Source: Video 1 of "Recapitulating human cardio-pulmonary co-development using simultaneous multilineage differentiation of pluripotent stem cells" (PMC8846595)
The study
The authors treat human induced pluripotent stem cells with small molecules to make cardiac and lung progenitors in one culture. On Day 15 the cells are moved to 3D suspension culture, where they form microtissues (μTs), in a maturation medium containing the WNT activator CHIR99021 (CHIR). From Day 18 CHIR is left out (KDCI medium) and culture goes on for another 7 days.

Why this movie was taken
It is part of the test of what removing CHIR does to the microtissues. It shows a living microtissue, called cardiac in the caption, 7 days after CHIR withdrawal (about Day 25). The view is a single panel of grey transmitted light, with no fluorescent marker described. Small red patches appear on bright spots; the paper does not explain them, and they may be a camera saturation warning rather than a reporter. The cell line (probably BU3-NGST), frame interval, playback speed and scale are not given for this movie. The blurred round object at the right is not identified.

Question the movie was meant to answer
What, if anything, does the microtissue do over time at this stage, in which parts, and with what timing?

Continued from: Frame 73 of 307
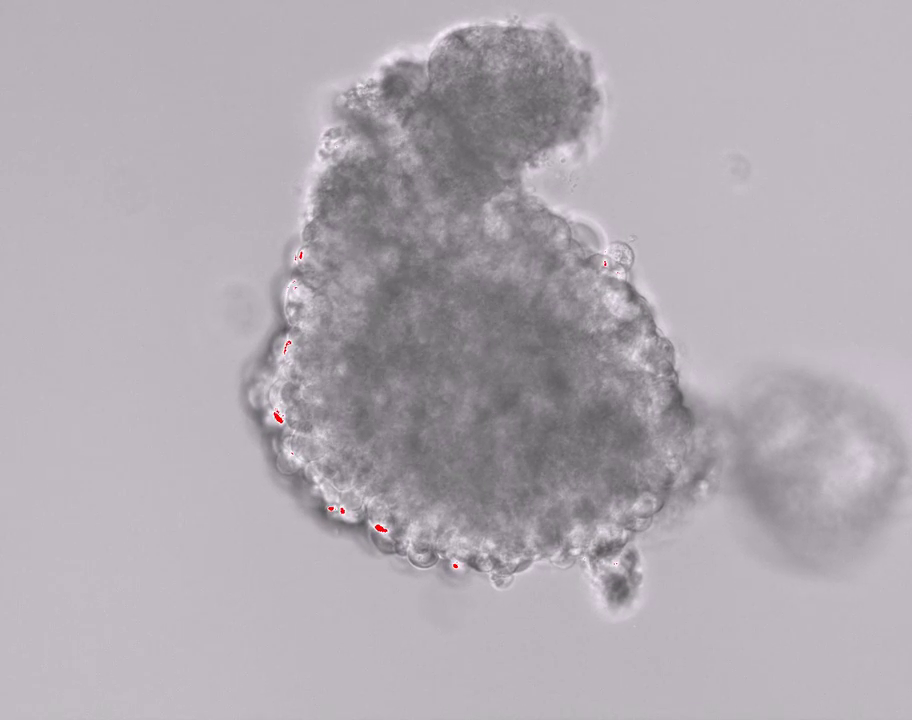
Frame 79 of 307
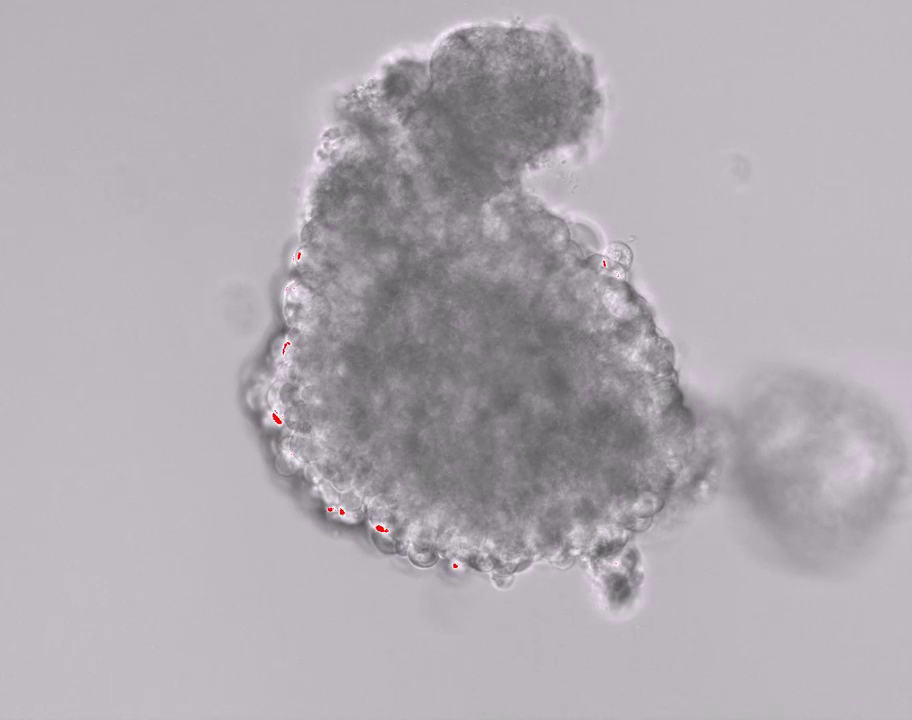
The microtissue completes the peak of its fourth twitch and is now relaxing, so this beat repeats the course of the second and third. The neck bends slightly further to about frame 75, then straightens by frames 78 to 79: surface cells on the outer flank ease outward, the lobe swings back the other way and the notch closes. The opposite shoulder returns with the flank but less, while the hanging clump barely moves.

The peak again comes about four frames after onset. A similar bend and release at the same neck each time suggests that the same coupled cardiomyocytes are recruited on every beat, with calcium now probably being cleared, cross-bridges detaching and deformed neighbours recoiling. About a quarter of the shortening across the outer junction remains at frame 79. The outer flank moves farther than the opposite one, so the body narrows across its middle by about half a percent at each peak. The squeeze is thus real but small, and the bend is the main motion. Steady pacing would put the next start near frames 92 to 93.

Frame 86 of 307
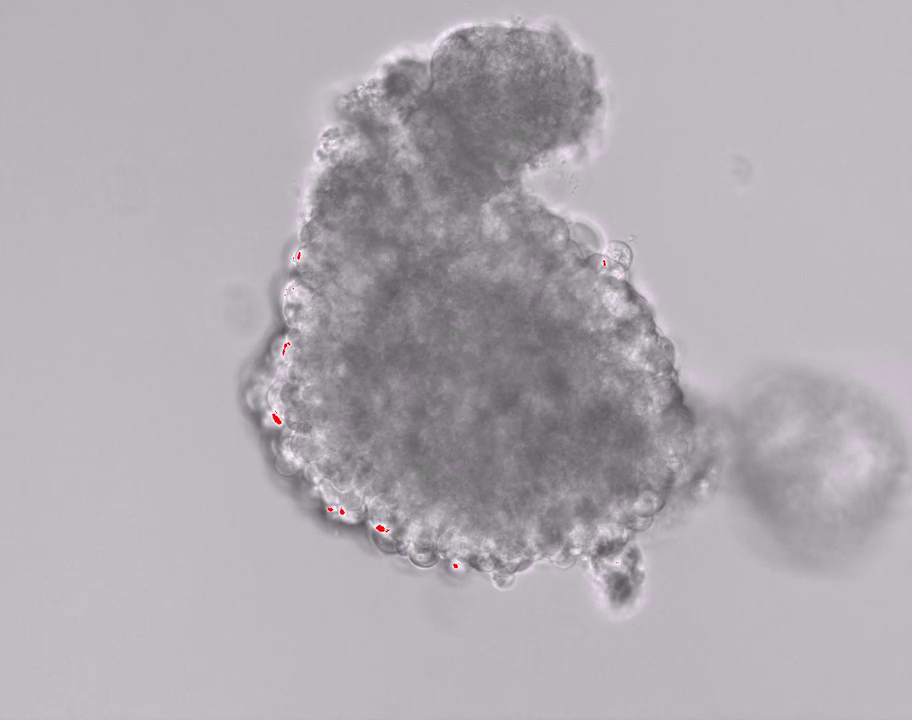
The microtissue finishes relaxing from its fourth twitch and rests, with no new contraction. Surface cells on the outer flank are back in place almost at once, and the opposite shoulder, smaller lobe and hanging clump show no pull and return. The outer side of the junction passes four fifths of its recovery at about frame 81, then lengthens slowly through frame 86 as the lobe creeps to its resting angle, the same two-phase relaxation as after earlier beats.

If cardiomyocytes drive the beats, calcium is probably low and the pacemaker group is drifting back toward threshold, although transmitted light shows neither. The blurred neighbour goes on settling over this interval, further than the flank beside it. It was displaced with that flank during the beat, so a loose contact or tether now recoiling is a likely reason, with slow drift added.

The quiet is expected before the next predicted start near frames 92 to 93, so it does not further test the rhythm.

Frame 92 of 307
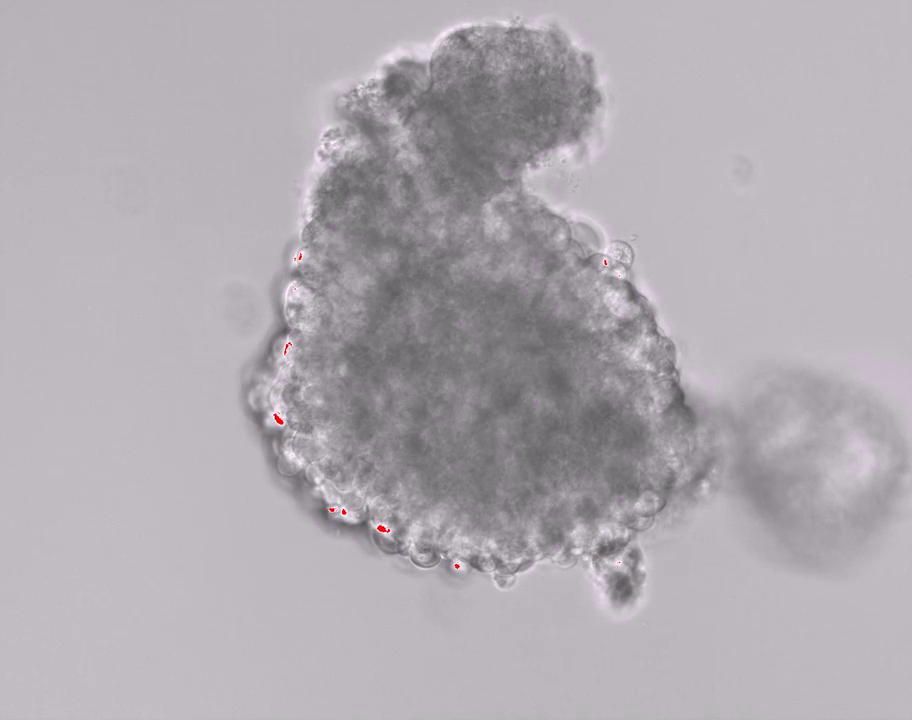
The microtissue rests through frames 90 to 91, then begins a fifth twitch by frame 92. Surface cells on the outer flank edge inward, keeping their shapes, and the lobe tilts the opposite way, toward that flank, so the outer side of the junction starts to shorten. The opposite shoulder shifts with the flank by less, and the hanging clump stays nearly fixed.

This onset falls where steady pacing predicted, about 20 to 21 frames after the last, so four gaps now agree within the uncertainty of judging such small starts. The pacemaker cells have probably reached threshold again, and the first sarcomeres are shortening as calcium rises in the coupled muscle.

The lower margin and a speck in the medium also shift slightly toward the neighbour, which is slow drift. Drift cannot account for the lobe moving the other way, so the start of a beat is already the better explanation, even though only its first part is seen here.

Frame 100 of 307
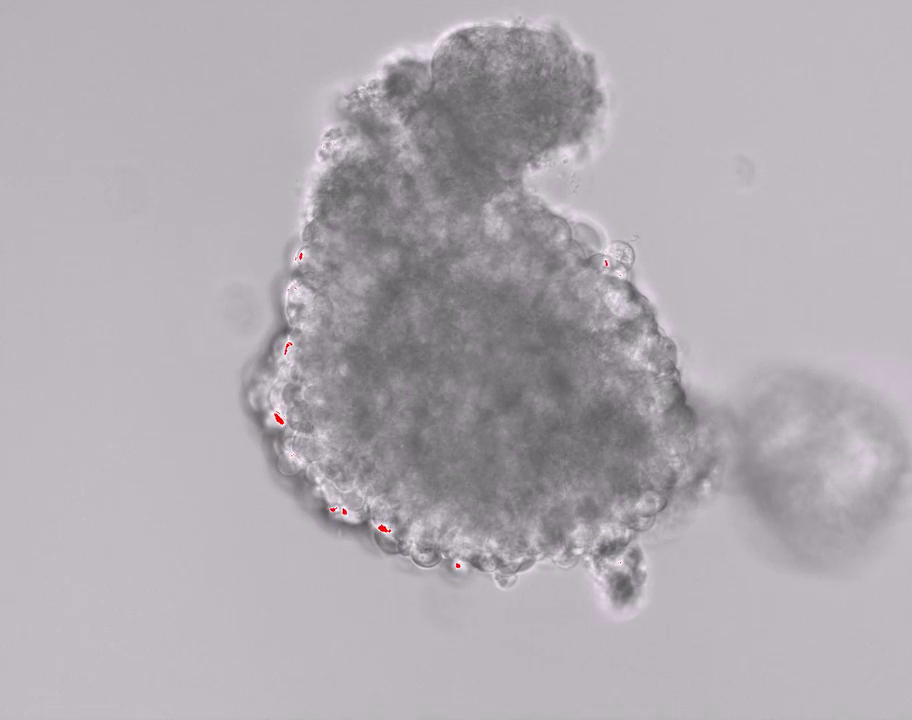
The microtissue completes its fifth twitch and is relaxing. Surface cells on the outer flank move further inward and slightly toward the neck by frame 95, hold near there to about frame 97, then ease back by frames 99 to 100. The lobe swings the opposite way and returns on the same schedule, opening and closing the notch. Most of the pull came after frame 92, as the first part of the bend led into the full one.

The cycle again lasts roughly 20 frames, with a short hold and then release, as expected if one pacemaker group keeps recruiting the same coupled cardiomyocytes. Calcium is probably now being cleared and cross-bridges are detaching, while deformed neighbours recoil.

The flank ends a sliver inward, and a speck in the medium is displaced the same way, so part of this is drift. Part is unfinished relaxation, because the outer side of the junction, measured within the tissue, still lacks about a fifth of its recovery at frame 100. Steady pacing would put the next start near frames 112 to 114.

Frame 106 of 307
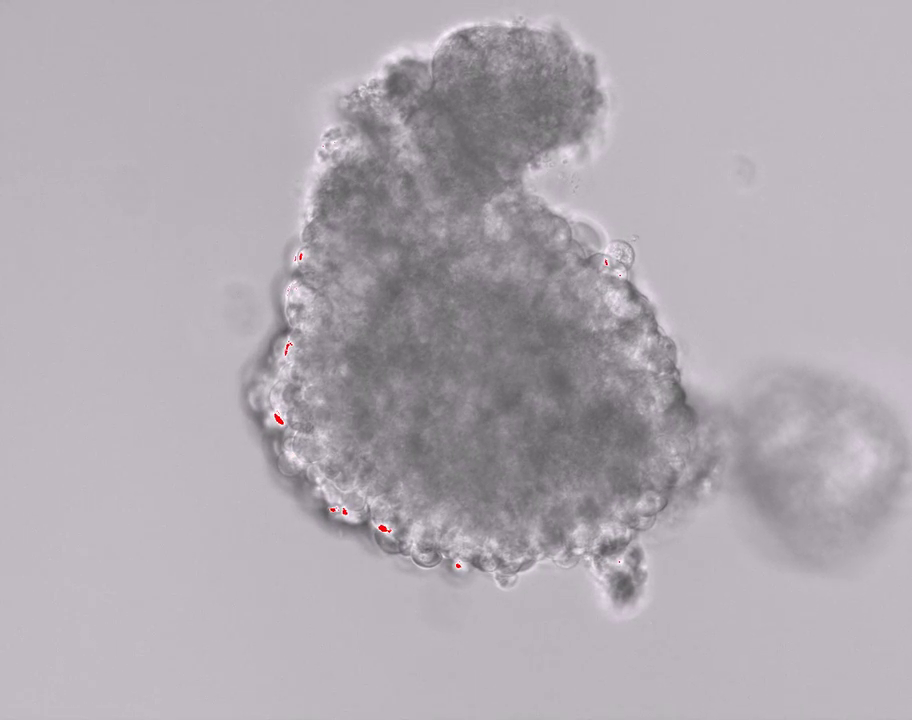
The microtissue is back at rest after its fifth twitch, with no new contraction. Surface cells on the outer flank ease outward by at most a sliver just after frame 100, then hold. The opposite shoulder, lower margin, smaller lobe and hanging clump show no pull and return. The outer side of the junction recovers nine tenths of its length by about frame 104 and is almost at its resting length by 106. The inward offset noted at frame 100 was therefore part slow relaxation and part drift, not a lasting contraction.

If cardiomyocytes drive the beats, this is diastole again: calcium is probably low, most cross-bridges are detached and the pacemaker group is depolarising slowly. The junction returns to nearly the same resting length before each beat, which would argue against calcium building up in the muscle from one cycle to the next, although calcium is not measured here. The pause is expected before the next predicted start near frames 112 to 114, so it does not test the rhythm.

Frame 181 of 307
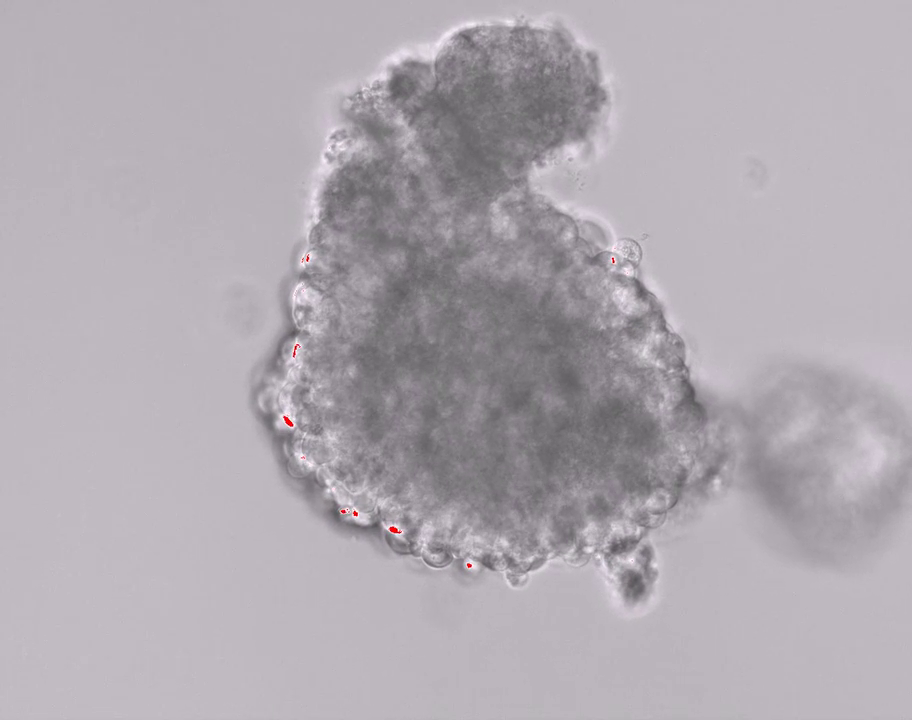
The microtissue beats four more times at the same neck and the same pace, a sign of durable pacing rather than a short run of spontaneous activity. Starts fall at about frames 113, 133, 154 and 174, so the gaps stay at 20 to 21 frames and none is skipped. In each, surface cells on the outer flank move inward while the lobe tilts to meet them and the notch opens, then everything returns. The shortening across the outer junction stays near 4%, so neither the pacemaker's firing nor its coupling to this muscle has visibly run down. The latest beat peaks at about frames 177 to 178 and is partly released by 181.

Both flanks, the hanging clump, the blurred neighbour and a medium speck have shifted the same way since frame 106, the smaller lobe less. Drift with a slight turn explains this; the main body has not narrowed at rest, as lasting contraction would require. The rounded surface cells remain attached, with no obvious shedding, so repeated small pulls have not visibly dislodged them.

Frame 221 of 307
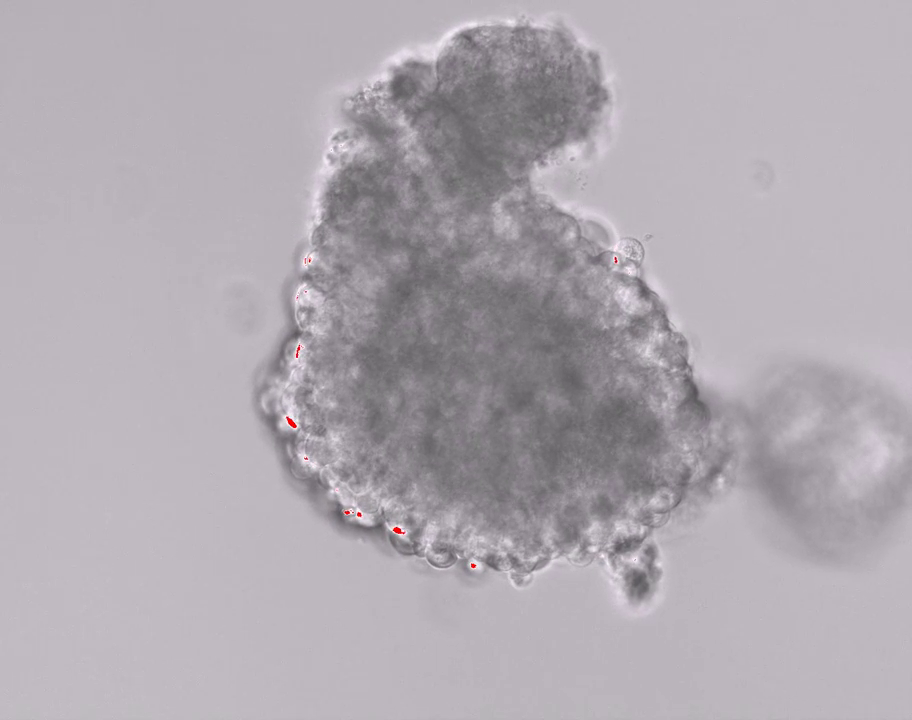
The microtissue keeps beating at the same neck and pace, with no visible sign of tiring. Two beats start, at about frames 195 and 215, again 20 to 21 frames apart with none skipped. In the second, surface cells on the outer flank move inward and the lobe tilts toward them from about frame 215 to 217–219, and about half the bend is released by 221. The shortening across the outer junction is still close to 4%. Such steadiness would fit one dominant pacemaker group still capturing the same coupled cardiomyocytes, which probably clear their calcium nearly fully between beats.

Frames 181 and 221 both catch early relaxation, yet the flank, opposite shoulder, hanging clump and a medium speck have all shifted the same way, the smaller lobe less. Continued drift with a slight turn explains this. At rest the main body has not narrowed. The lobe swings as a nearly rigid piece on the bending neck, and the surface cells remain attached, so contraction has not visibly spread or reshaped the tissue.

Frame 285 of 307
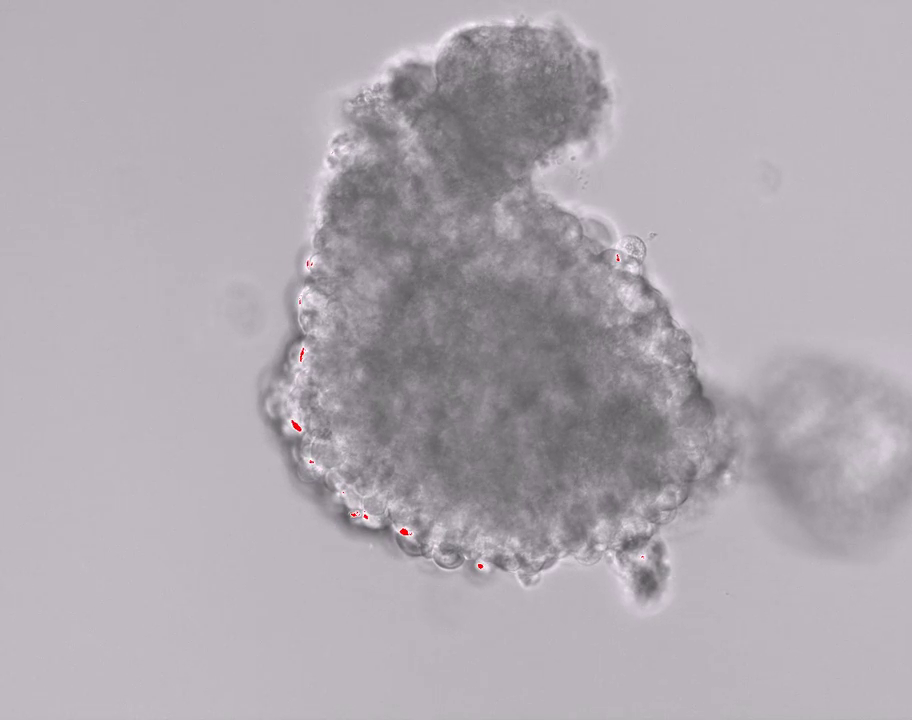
The microtissue is still beating at the same neck near the end of the movie, at an unchanged pace. Three beats start, at about frames 236, 256 and 277, each 20 to 21 frames after the last. In the latest one, surface cells on the outer flank rest through frame 276, are furthest in near 280 and are mostly released by 283 to 285; the lobe tilts the opposite way and returns with them. The shortening across the outer junction has stayed near 4% since the first beat, so the same coupled cardiomyocytes are probably recruited each time by one dominant pacemaker group.

Since frame 221, the lower margin and hanging clump have drifted toward the blurred neighbour more than the upper body, while the lobe's resting place has barely moved. The flanks have shifted slightly in opposite directions along the body's length, as a slow turn would produce, and the main body has not narrowed at rest. Surface cells stay attached. The lobe keeps its own size and shape almost unchanged as it swings, so it may be carried rather than contracting. One microtissue without a CHIR-treated comparison cannot show that withdrawal caused this beating.

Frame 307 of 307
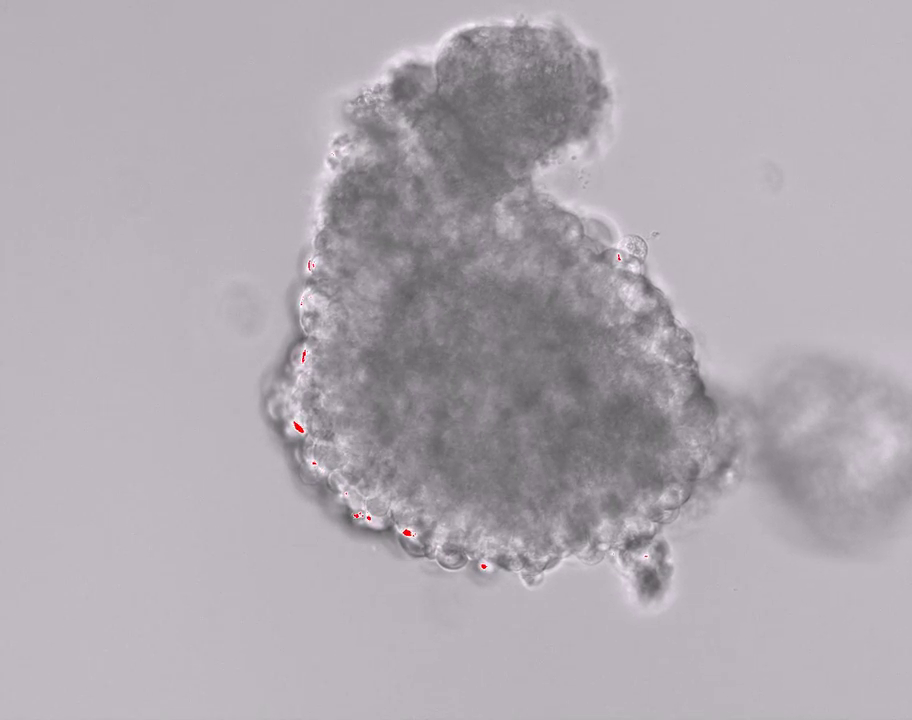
The microtissue fits one last beat into the movie, on schedule and at the same neck. Its surface cells on the outer flank rest through frame 296, have moved inward and slightly toward the neck by 300, and are largely released by 307, while the lobe swings the opposite way and back. This start is about 20 frames after the last and makes it the fifteenth beat in view, with no beat missed.

Release is about four fifths complete across the outer junction, which matches the same point after earlier beats; the lower margin, hanging clump and specks in the medium also end shifted the same way, so drift accounts for some of the flank's remaining offset.

Over the whole movie, small, regular bending at the neck is best explained by coupled cardiomyocytes under a stable pacemaker, still active 7 days after CHIR removal. The lobe and main body turn in opposite directions at each beat, which rocking or drift cannot do. Whether the muscle lies only on the outer side of the neck, or more widely with the thin neck yielding most, remains open. Without a time scale, calcium signal or CHIR-treated control, neither the true rate nor the effect of withdrawal can be judged.

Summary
The microtissue beats as a hinge. Probably a pacemaker group excites coupled cardiomyocytes, whose calcium rises and whose sarcomeres shorten, bending the tissue at the neck between the main body and the smaller lobe. At each beat the lobe tilts by nearly two degrees toward the flank away from the blurred neighbour, while the main body turns slightly the other way. The outer side of the junction shortens by about 4% and the notch on the other side opens. Surface cells on the outer flank are carried inward by about 1% of the body's width; the opposite shoulder moves the same way slightly less, so the middle of the body narrows by only about half a percent. The lower margin follows weakly and the hanging clump barely moves. Fifteen beats start, at about frames 11, 32, 51, 71, 92, 113, 133, 154, 174, 195, 215, 236, 256, 277 and 296–297. None is skipped. Each peaks about three to five frames after onset and is about four fifths released by eight to eleven frames; a slow tail then finishes the return. Meanwhile the whole tissue slowly drifts and turns by about three degrees, the clump moving much farther than the lobe. The main body keeps its resting width, and no clear shedding of surface cells is seen.

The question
Largely answered for this microtissue. Seven days after CHIR withdrawal it contracts spontaneously and regularly, once per roughly 20 frames, with a small bend centred on the neck. Lobe and body turn in opposite directions and return every time, so drift or rocking of a stiff tissue cannot be the cause. The amount of shortening does not fade over fifteen beats. The blurred neighbour moves with the flank beside it while a speck in the medium does not jump, so it is probably in contact and towed. Drift and turning explain the larger displacement between the first and last frames. That cardiomyocytes drive the beat is an inference from the rhythm and time course. The paper's calcium movie of a cardiac microtissue shows similarly regular transients throughout the tissue, but it does not report on this one. Frames repeat in the file, so onsets are good to about two frames. Without a frame interval the beat rate is unknown, and without a comparison kept on CHIR no effect of withdrawal can be shown. In other work on human iPSC-derived cardiomyocytes in flat culture, those with or without CHIR were functional, although CHIR restrained sarcomere build-up [PMC11784517], so beating alone would not prove a benefit of removing it.

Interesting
1. The strongest shortening lies across the outer side of the neck, while the lobe swings almost as a rigid piece. Muscle may be concentrated there, or contract more widely with the thin neck yielding most; the lobe could be passive or contain muscle that mainly shows as bending. Confidence is high for the bending and low for where the muscle is. Calcium imaging, followed by troponin T, NKX2-1 and connexin 43 staining of the same microtissue, would test this.

2. The period stays near 20 frames and the shortening near 4% throughout, and each relaxation has a fast phase and a slow tail. This could mean one dominant pacemaker and nearly complete relaxation before each beat; the tail may be passive creep or slow calcium clearance. Confidence is high for the timing and low for the mechanism. Timed calcium or voltage imaging alongside motion would separate tail explanations, and ivabradine to block HCN channels or ryanodine to disturb the calcium store could separate pacemaker mechanisms.

3. Rounded surface cells or blebs stay attached through many tugs. They could be dying cells, fluid-filled vesicles or a loosely adherent outer layer. Confidence is high that most persist and low about identity. Annexin V with a membrane-impermeant viability dye, then E-cadherin staining and sectioning, would distinguish these.

